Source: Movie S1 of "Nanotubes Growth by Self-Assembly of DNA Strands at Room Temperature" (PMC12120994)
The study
The authors mix five short synthetic DNA strands, designed to pair into a double-crossover tile with sticky ends that can join into tubes, and test what they do at constant room temperature without the usual heating and cooling step. They compare a sodium-based buffer with conventional magnesium buffers, in bulk solution and inside droplets and vesicles. There are no cells.

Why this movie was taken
It is the bulk-solution case in the sodium buffer, TANa (40 mM Trizma base, 20 mM acetic acid, 100 mM NaCl). One strand of the tile carries the dye Cy3, so bright signal is labelled DNA. Single greyscale panel, wide-field fluorescence, 100x oil objective probably; bulk samples were held in a 6 mm PDMS well between glass coverslips. Described as real-time video; the printed label runs from Day 1 to Day 20 of incubation, so it appears to join short clips from different days, not necessarily of the same field. Strand concentration and frame interval are not stated for this movie. Scale bar 10 µm.

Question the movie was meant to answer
What does the labelled DNA look like in bulk solution at different incubation times, and does its form, size or movement differ between them?

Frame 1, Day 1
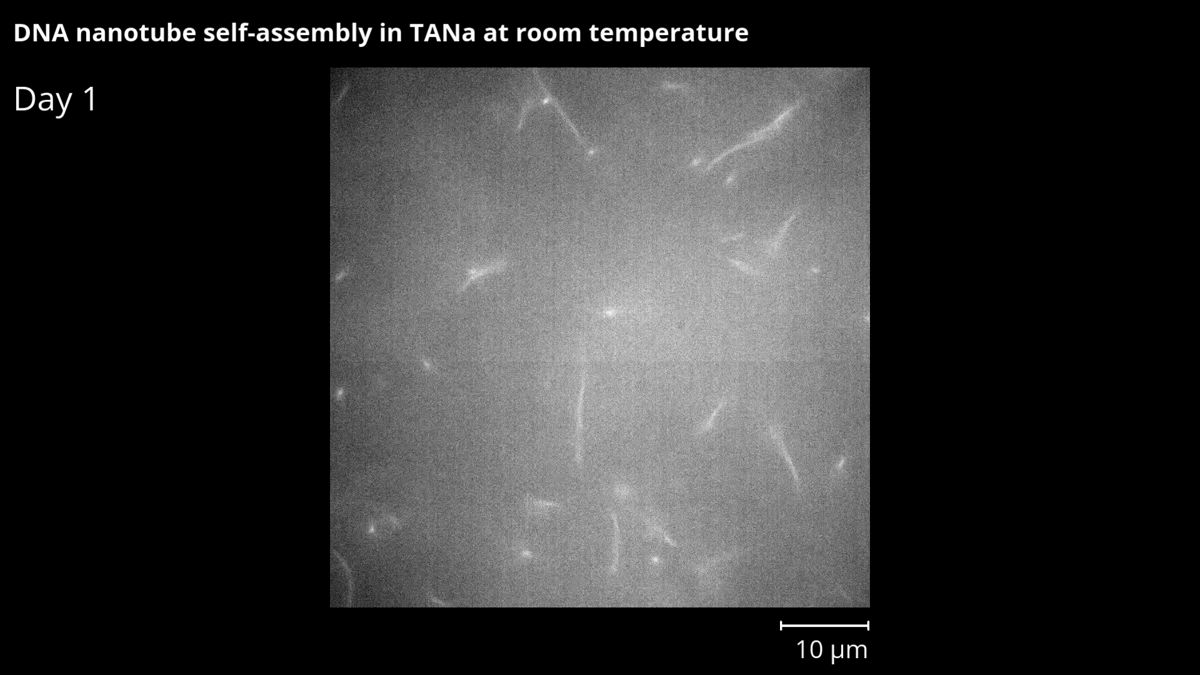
Five short DNA strands are meant to pair into a double-crossover tile, two helices held side by side, whose four sticky ends bind neighbouring tiles. Because the joints are slightly angled, such lattices are known to curl and close into tubes roughly 10 nm wide, which lengthen by adding tiles or joining end to end. Cations must screen the repulsion between phosphate backbones. Magnesium usually does this, with heating to undo wrong pairings; here 100 mM sodium must suffice at room temperature, probably by keeping pairing weak enough for errors to come apart. The movie tests how the product changes over 20 days.

By Day 1 the strands have already assembled into micrometre-scale filaments: Cy3-labelled DNA forms slender, gently curved rods, mostly a few micrometres long, with one of about 13 µm. Their near-straightness fits stiff tubes rather than flexible duplex DNA, though optical blur hides whether each is one tube or a bundle. Scattered bright spots may be short tubes, tubes seen end-on or aggregates, and a sharply bent filament with a spot at its kink could be a defect or two tubes touching. The diffuse background probably includes unassembled strands or tiles as well as out-of-focus tubes, so material for growth may remain. Partly blurred filaments suggest tubes suspended at different depths; one frame cannot show their motion.

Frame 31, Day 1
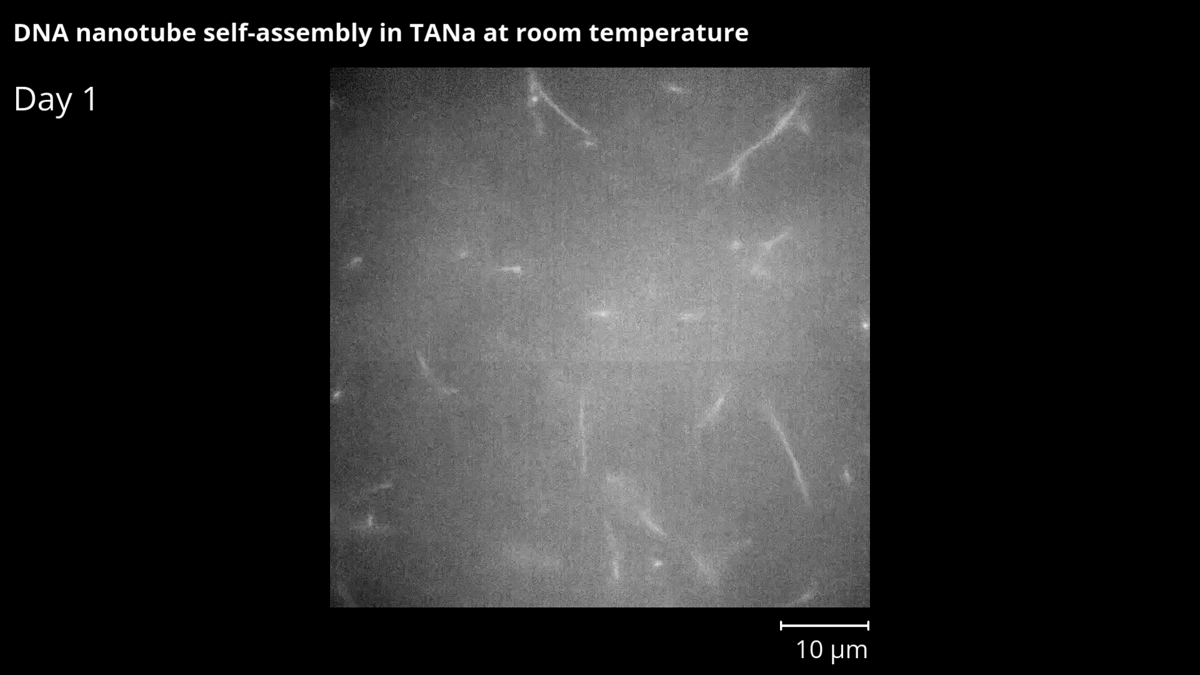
The tubes are freely suspended and jostled by thermal collisions with water: neighbours shift, turn and tilt in different directions, which fits Brownian motion better than flow. Several bend and recover, including the upright filament near the centre, which bows and then straightens, as expected for stiff but not rigid polymers.

Tilting also explains some of the earlier bright spots. The central one spreads into a short rod, so it was probably a tube seen nearly end-on, its dye stacked along the line of sight. Likewise, the rod at the lower right goes from about 7 to 13 µm in view, more likely by swinging into the focal plane than by adding tiles this quickly.

The kinked filament's arms change angle yet stay together, favouring a flexible joint or defect over chance overlap. A small labelled piece reaches the lower end of the longest filament, which now looks forked; this could be binding or just overlap in depth.

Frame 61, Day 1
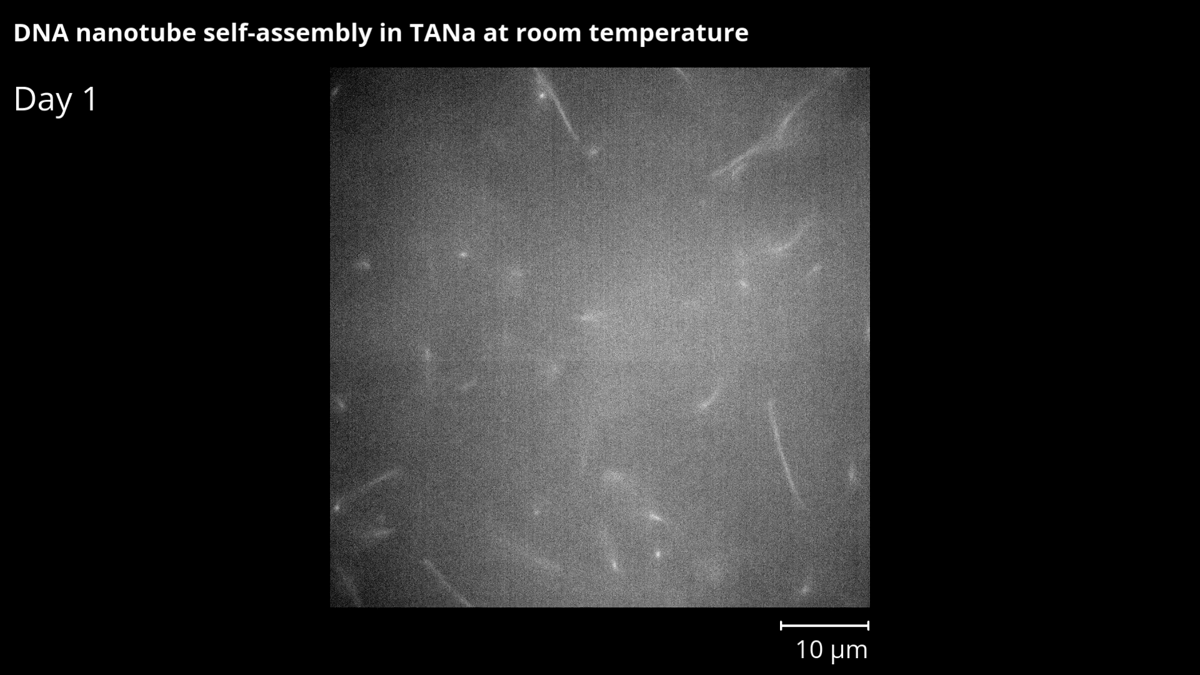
The tubes keep diffusing, turning and bending without net growth that I can see. The long rod at lower right bows, takes a shallow S shape and bows again, yet stays about 13 µm long, supporting the earlier view that its apparent lengthening was tilt. The upright central tube fades as it leaves focus, while another enters at the lower left edge.

The forked filament at upper right is probably more than one tube. It folds into a sharp elbow, then largely straightens, and its lower half now resolves into two nearly parallel strands. Because these stay close while the whole structure flexes, lateral contact or partial bundling looks likelier than momentary overlap, though a flexible defect could also make the elbow. If sodium screens the backbones enough, neighbouring tubes can touch, but this does not show a permanent join.

The curved filament left of centre now appears as two short pieces. It may have broken, but its middle may simply have left focus.

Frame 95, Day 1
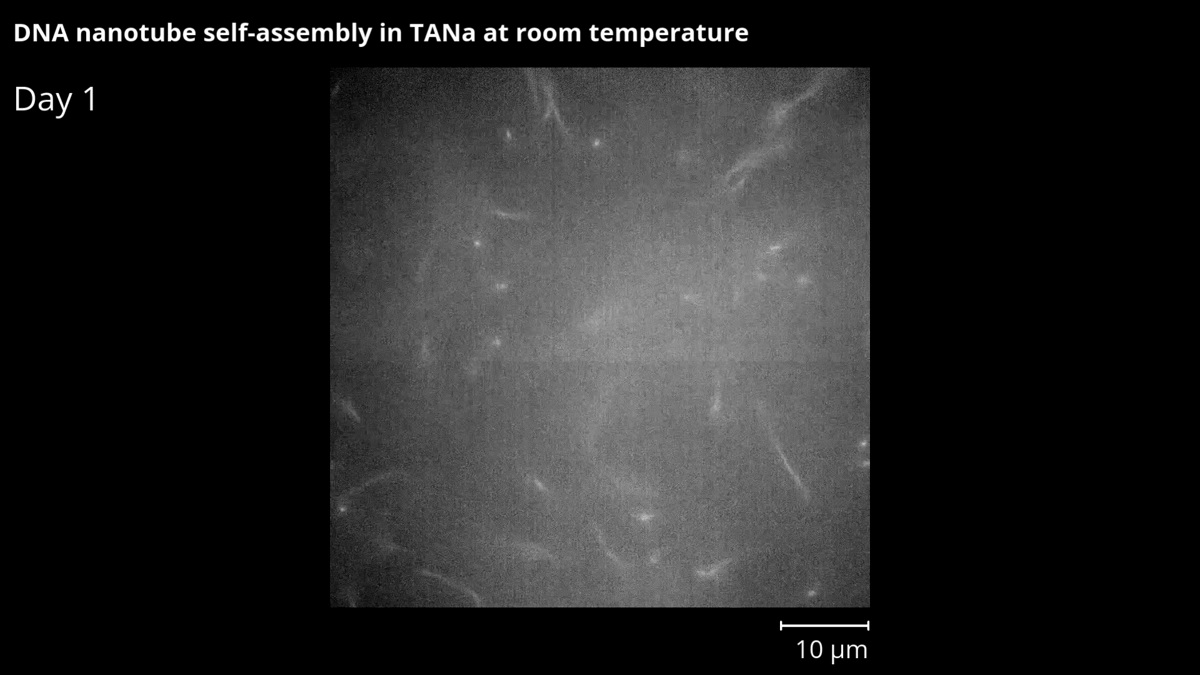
The tubes still show thermal motion without detectable assembly, and several now move between orientations that change how they look. Near the bottom, one compact spot opens into a short rod and then contracts again, which strengthens the reading that some spots are short tubes seen nearly end-on rather than aggregates. A short curved tube right of centre swings upright, while the long rod beside it bends and straightens at about 12-13 µm. Its upper end dims, as expected if it tips out of focus.

The upper-right structure bends into a step, yet its strands stay together, adding support for lateral contact or a small bundle. At the top edge, a second strand appears beside a formerly single-looking rod, and the pair now forms a fork. This could be two tubes touching, but overlap at different depths is equally possible. New rods sharpen out of blur elsewhere, so they most likely drifted into focus rather than nucleated.

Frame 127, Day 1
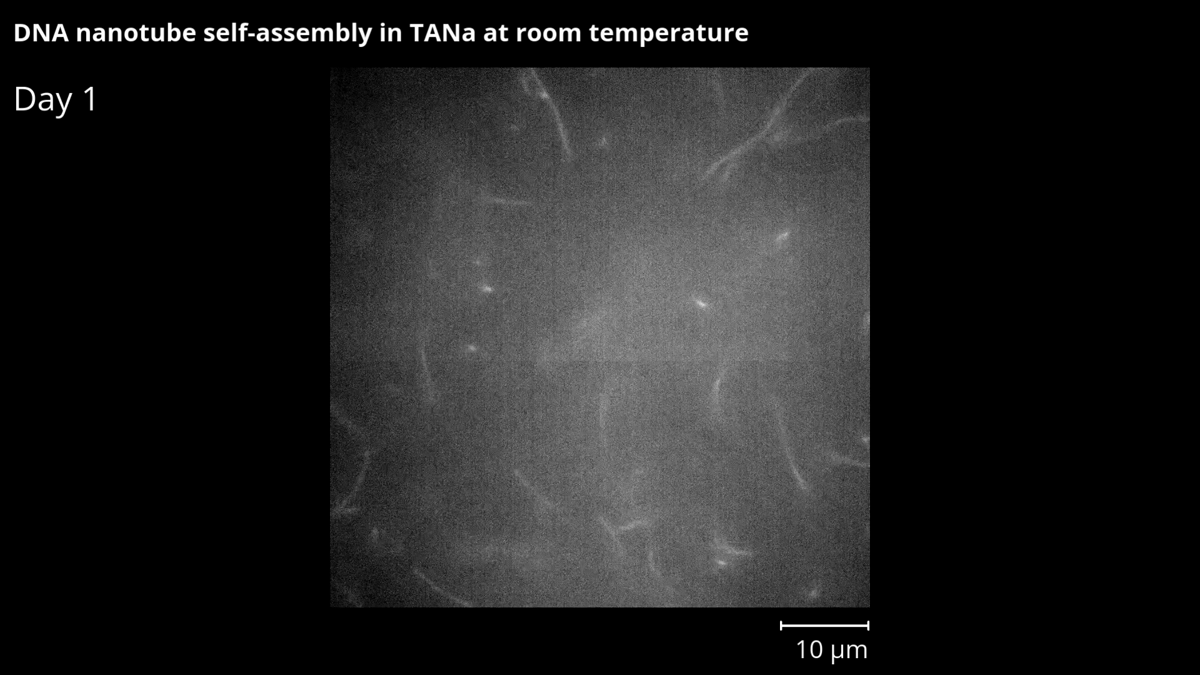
The tubes continue to tumble and flex, with no net growth or loss that I can distinguish from movement in depth. The long rod at lower right is the clearest control: its visible part shrinks to roughly half, then returns to about 11 µm, so it tipped out of focus and back rather than losing and regaining tiles. Two spots right of centre each stretch into short rods and contract again, further support for short tubes turning end-on.

The upper-right structure unfolds its step while its lower strands stay side by side, and a third, faint arm now runs rightward from the bend. The shared motion favours a small bundle whose tubes splay apart at the bend, held perhaps by sticky-end mispairing or entanglement; a branched lattice is possible too. By contrast, the top-edge fork briefly looks like one rod before its second arm reappears, leaving overlap plausible. New T-shaped and crossed rods near the bottom are likewise only possible contacts.

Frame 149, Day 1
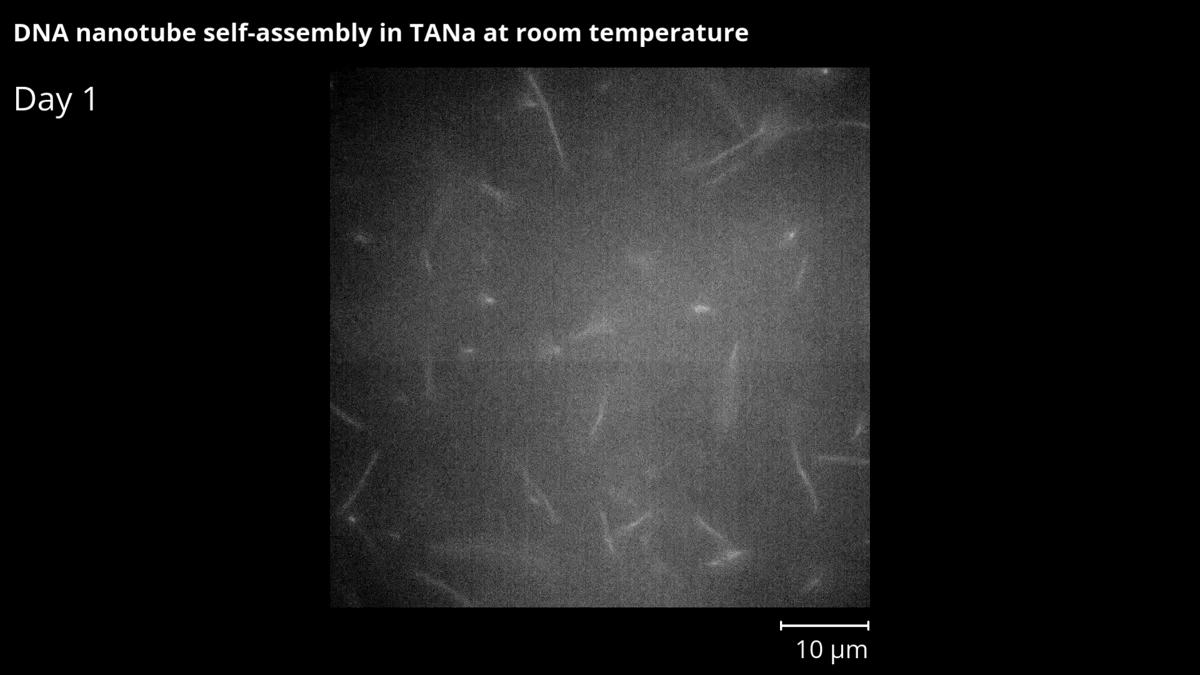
The tubes keep diffusing, and the upper-right structure now shows better where its members are held. Its two lower strands run as parallel lines with a clear gap while both still point back to the bend. A similar gap was already visible before this interval, so close bundling along their length is unlikely, and tubes joined or entangled near one node fit better. The arm running to the top edge fades while a faint one sharpens on the other side of the node. For part of the interval both are in view, so they are separate tubes rather than one arm swinging across; whether the new one belongs to the node or only passes near it is not clear.

At the top edge, the fork's second arm shortens to a spot and reopens as a stub beside the rod, fitting a short tumbling tube that may be tethered. Near the bottom, the T-shaped pair opens into a V with its arms still close, making a flexible contact somewhat likelier.

A central haze gradually sharpens into a rod and a spot, and the upright tube to its right lengthens over a blurred lower half; both fit movement in depth, not growth.

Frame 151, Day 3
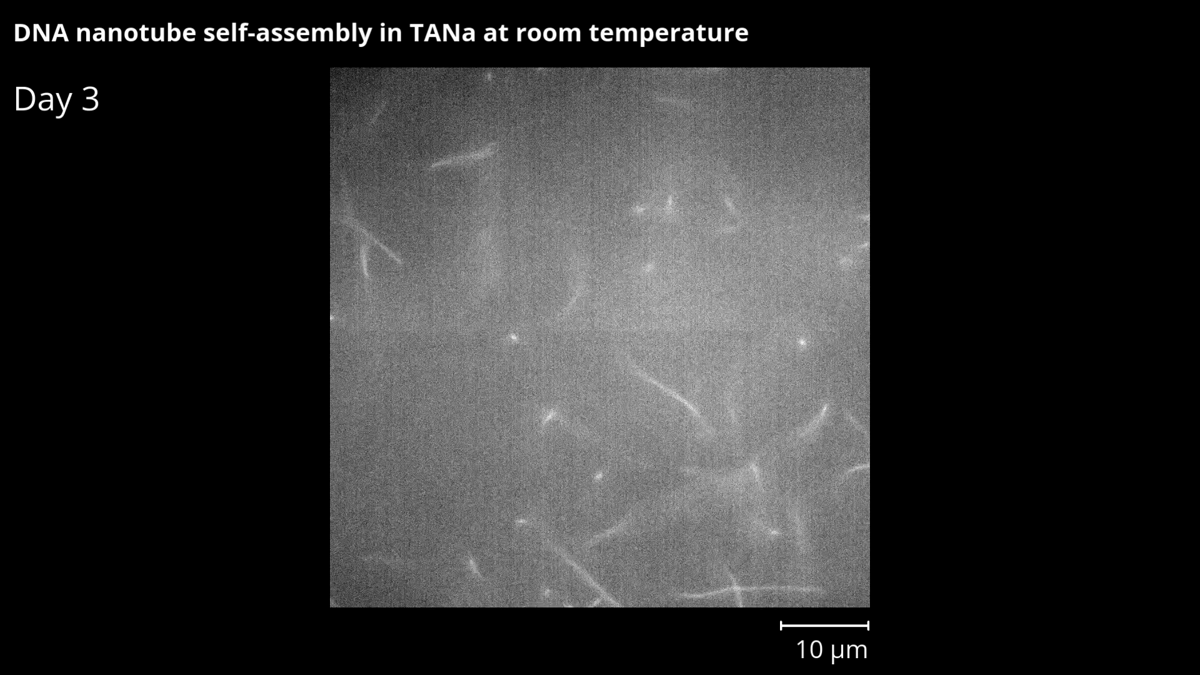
After two more days at room temperature the tubes persist as separate, gently curved filaments, so the sodium-supported lattice neither falls apart nor collapses into clumps. None of the Day 1 tubes can be recognised, so this is most likely a different field, and only the populations can be compared.

The longest clear rod, near the bottom edge, spans about 16 µm, and a diagonal neighbour reaches roughly 15 µm before leaving view, against about 13 µm on Day 1. Many others are still a few micrometres long or appear as spots. That allows slow lengthening, by tile addition or end-to-end joining, but too few tubes are in focus to establish it.

At lower right, several partly blurred filaments converge around a bright short piece, an arrangement some 30 µm across. This may be a joined or entangled cluster like the Day 1 node, or tubes overlapping in depth; the fork at left is equally ambiguous. The background is brighter than at the end of Day 1 but not than in its first frame, because the whole signal fell by about 40% during that clip, probably as Cy3 bleached. The step up therefore says nothing about how much DNA has assembled.

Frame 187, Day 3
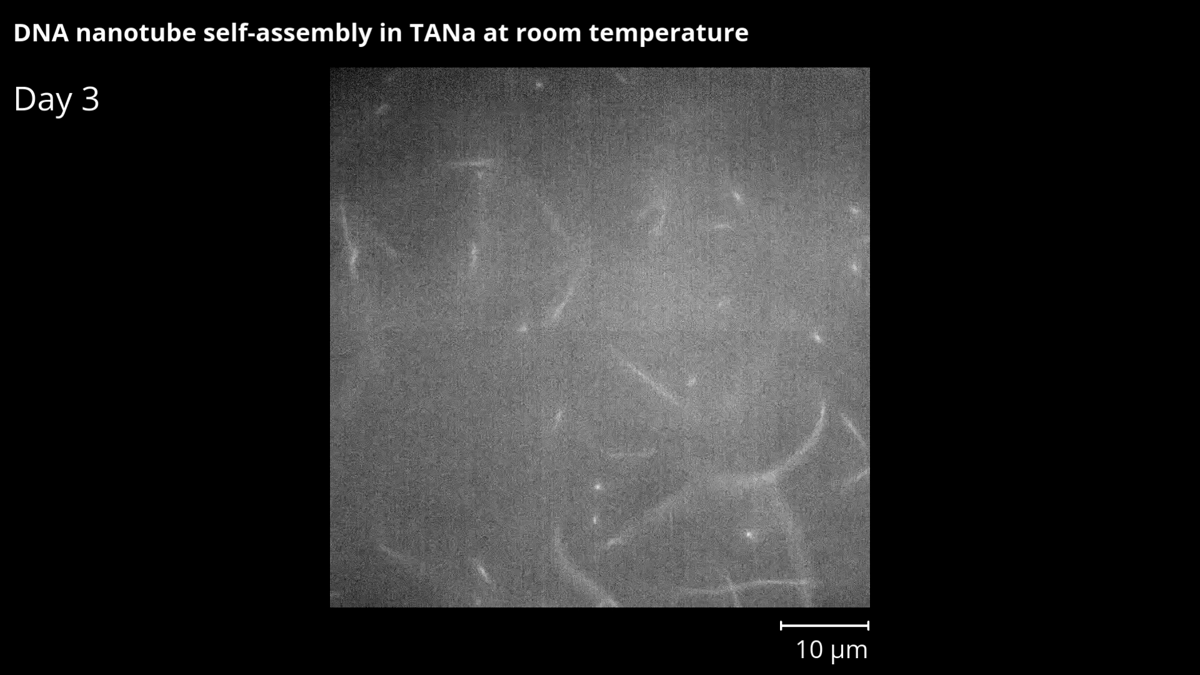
The large lower-right structure moves into focus and resolves into one continuous, bending path about 30 µm long, with an arm of roughly 14 µm meeting it near its right-hand bend. My earlier picture of filaments converging on a bright short piece needs correcting: the path persists after that piece fades, so the piece was probably a separate tube in front of it.

At more than twice the longest Day 1 rod, this path favours lengthening since then, perhaps by end-to-end joining, although different fields were sampled. It looks broad, but defocus could widen a single tube as easily as bundling. The arm swings towards the bend and then seems to meet it, which suggests a flexible junction without ruling out overlap.

Elsewhere the tubes undergo thermal motion. The central diagonal rod shortens in view as its end blurs, which fits tilt. Above it, a curved tube is approached by a separate diagonal tube that sharpens out of haze, and the two end the interval meeting at a corner. They look like one path there, but the gap between them a little earlier favours two tubes touching or overlapping. The left fork's arms stay together while one shortens and fades, leaving a joint plausible.

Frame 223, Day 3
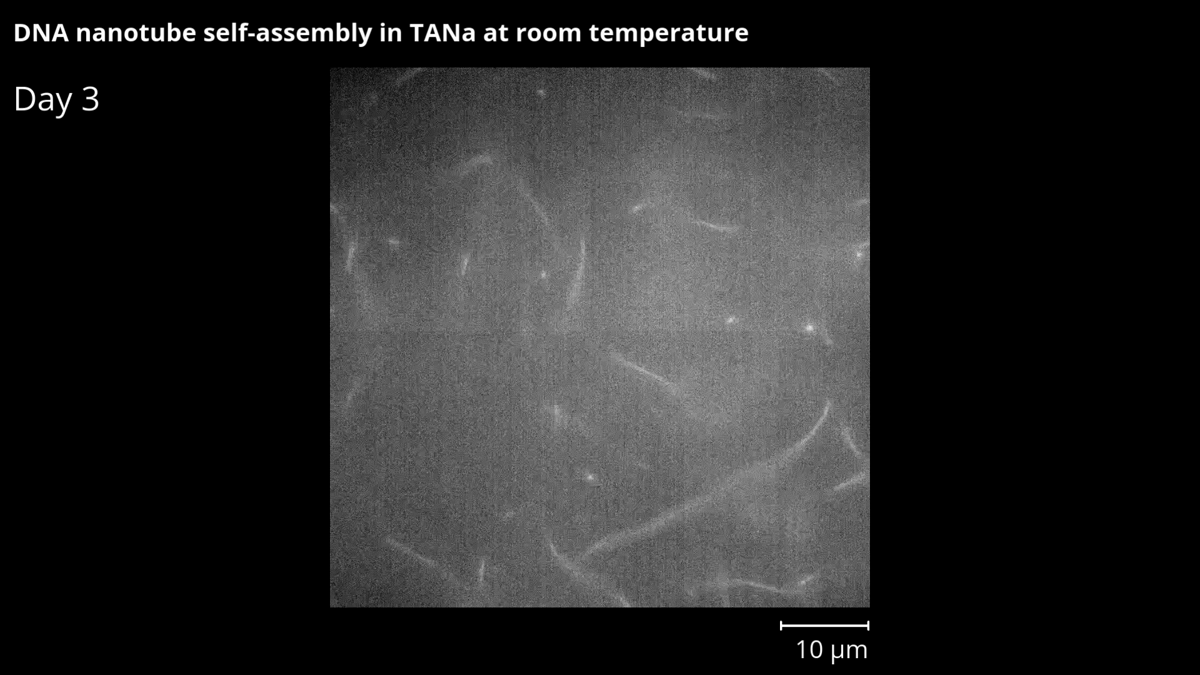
The long structure at lower right now behaves as one very long, flexible filament. Its bend relaxes through a shallow S into a gently curved line about 33 µm long. It looks slender along the stretches that come into focus and broad again when they blur, so much of its width was defocus, favouring a single tube or thin bundle over a thick cable. Its shape changes smoothly while its two ends stay visible, as expected if thermal bending acts on a stiff polymer; no new growth is needed.

The arm I read as a likely flexible junction fades early, and the main filament straightens without it. That weakens the junction idea, although residual haze near the former meeting point means the arm could have tipped out of focus still attached. The filament's lower end now reaches a curved neighbour; this may be contact or overlap.

The left fork also loses support as a joint, because one arm contracts to a spot several micrometres from the other. The central rod blurs and resharpens, showing movement in depth again.

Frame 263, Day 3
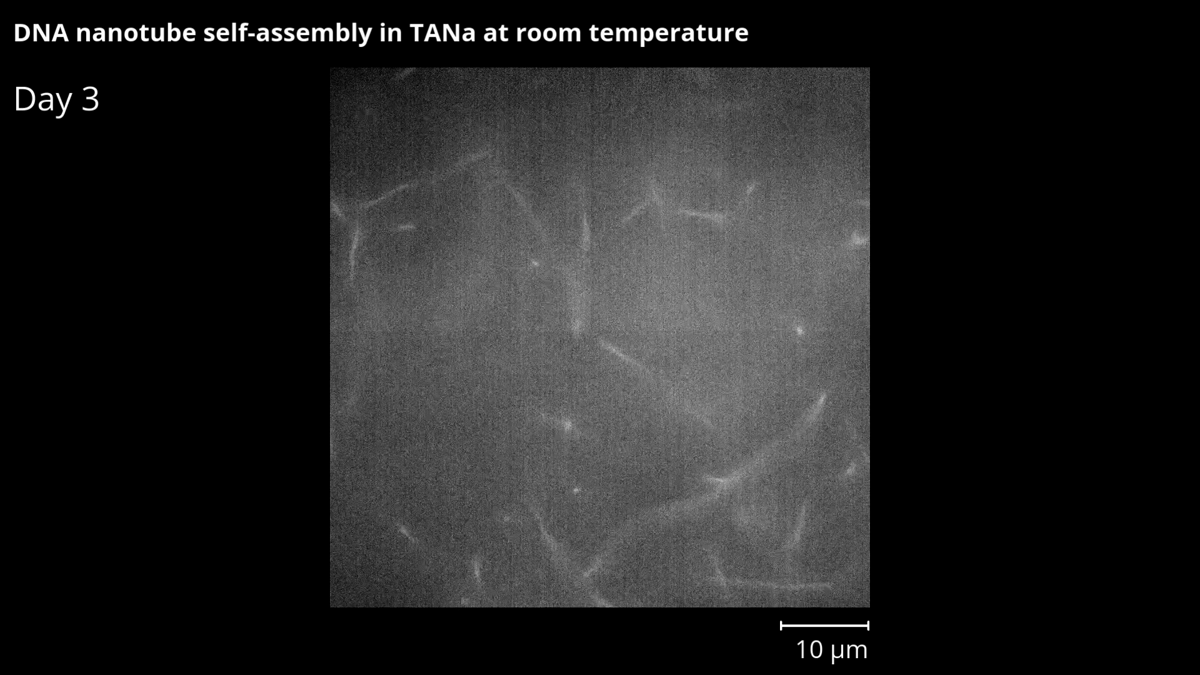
The tubes keep bending and moving through depth, and the long filament at lower right again holds its length, at roughly 33-35 µm, while cycling between S shapes and a smoother arc. That supports a continuous tube or thin bundle rather than pieces aligned by chance. Its lower end stays close to the curved neighbour despite fading once, so contact is somewhat likelier than before, though the two do not clearly move as one. A short tube sharpens beside its middle and now appears to touch it; one approach cannot distinguish binding from overlap.

Several other tubes prove longer than they looked. At upper left a stub extends to about 16 µm as its left part comes into focus, and the central diagonal rod goes from about 9 to 16 µm in view. Tilt explains this better than tile addition so quickly, so single-frame lengths underestimate the Day 3 population. Near the bottom, a short arm stays at one end of a rod of about 12 µm, suggesting, but not proving, a joint.

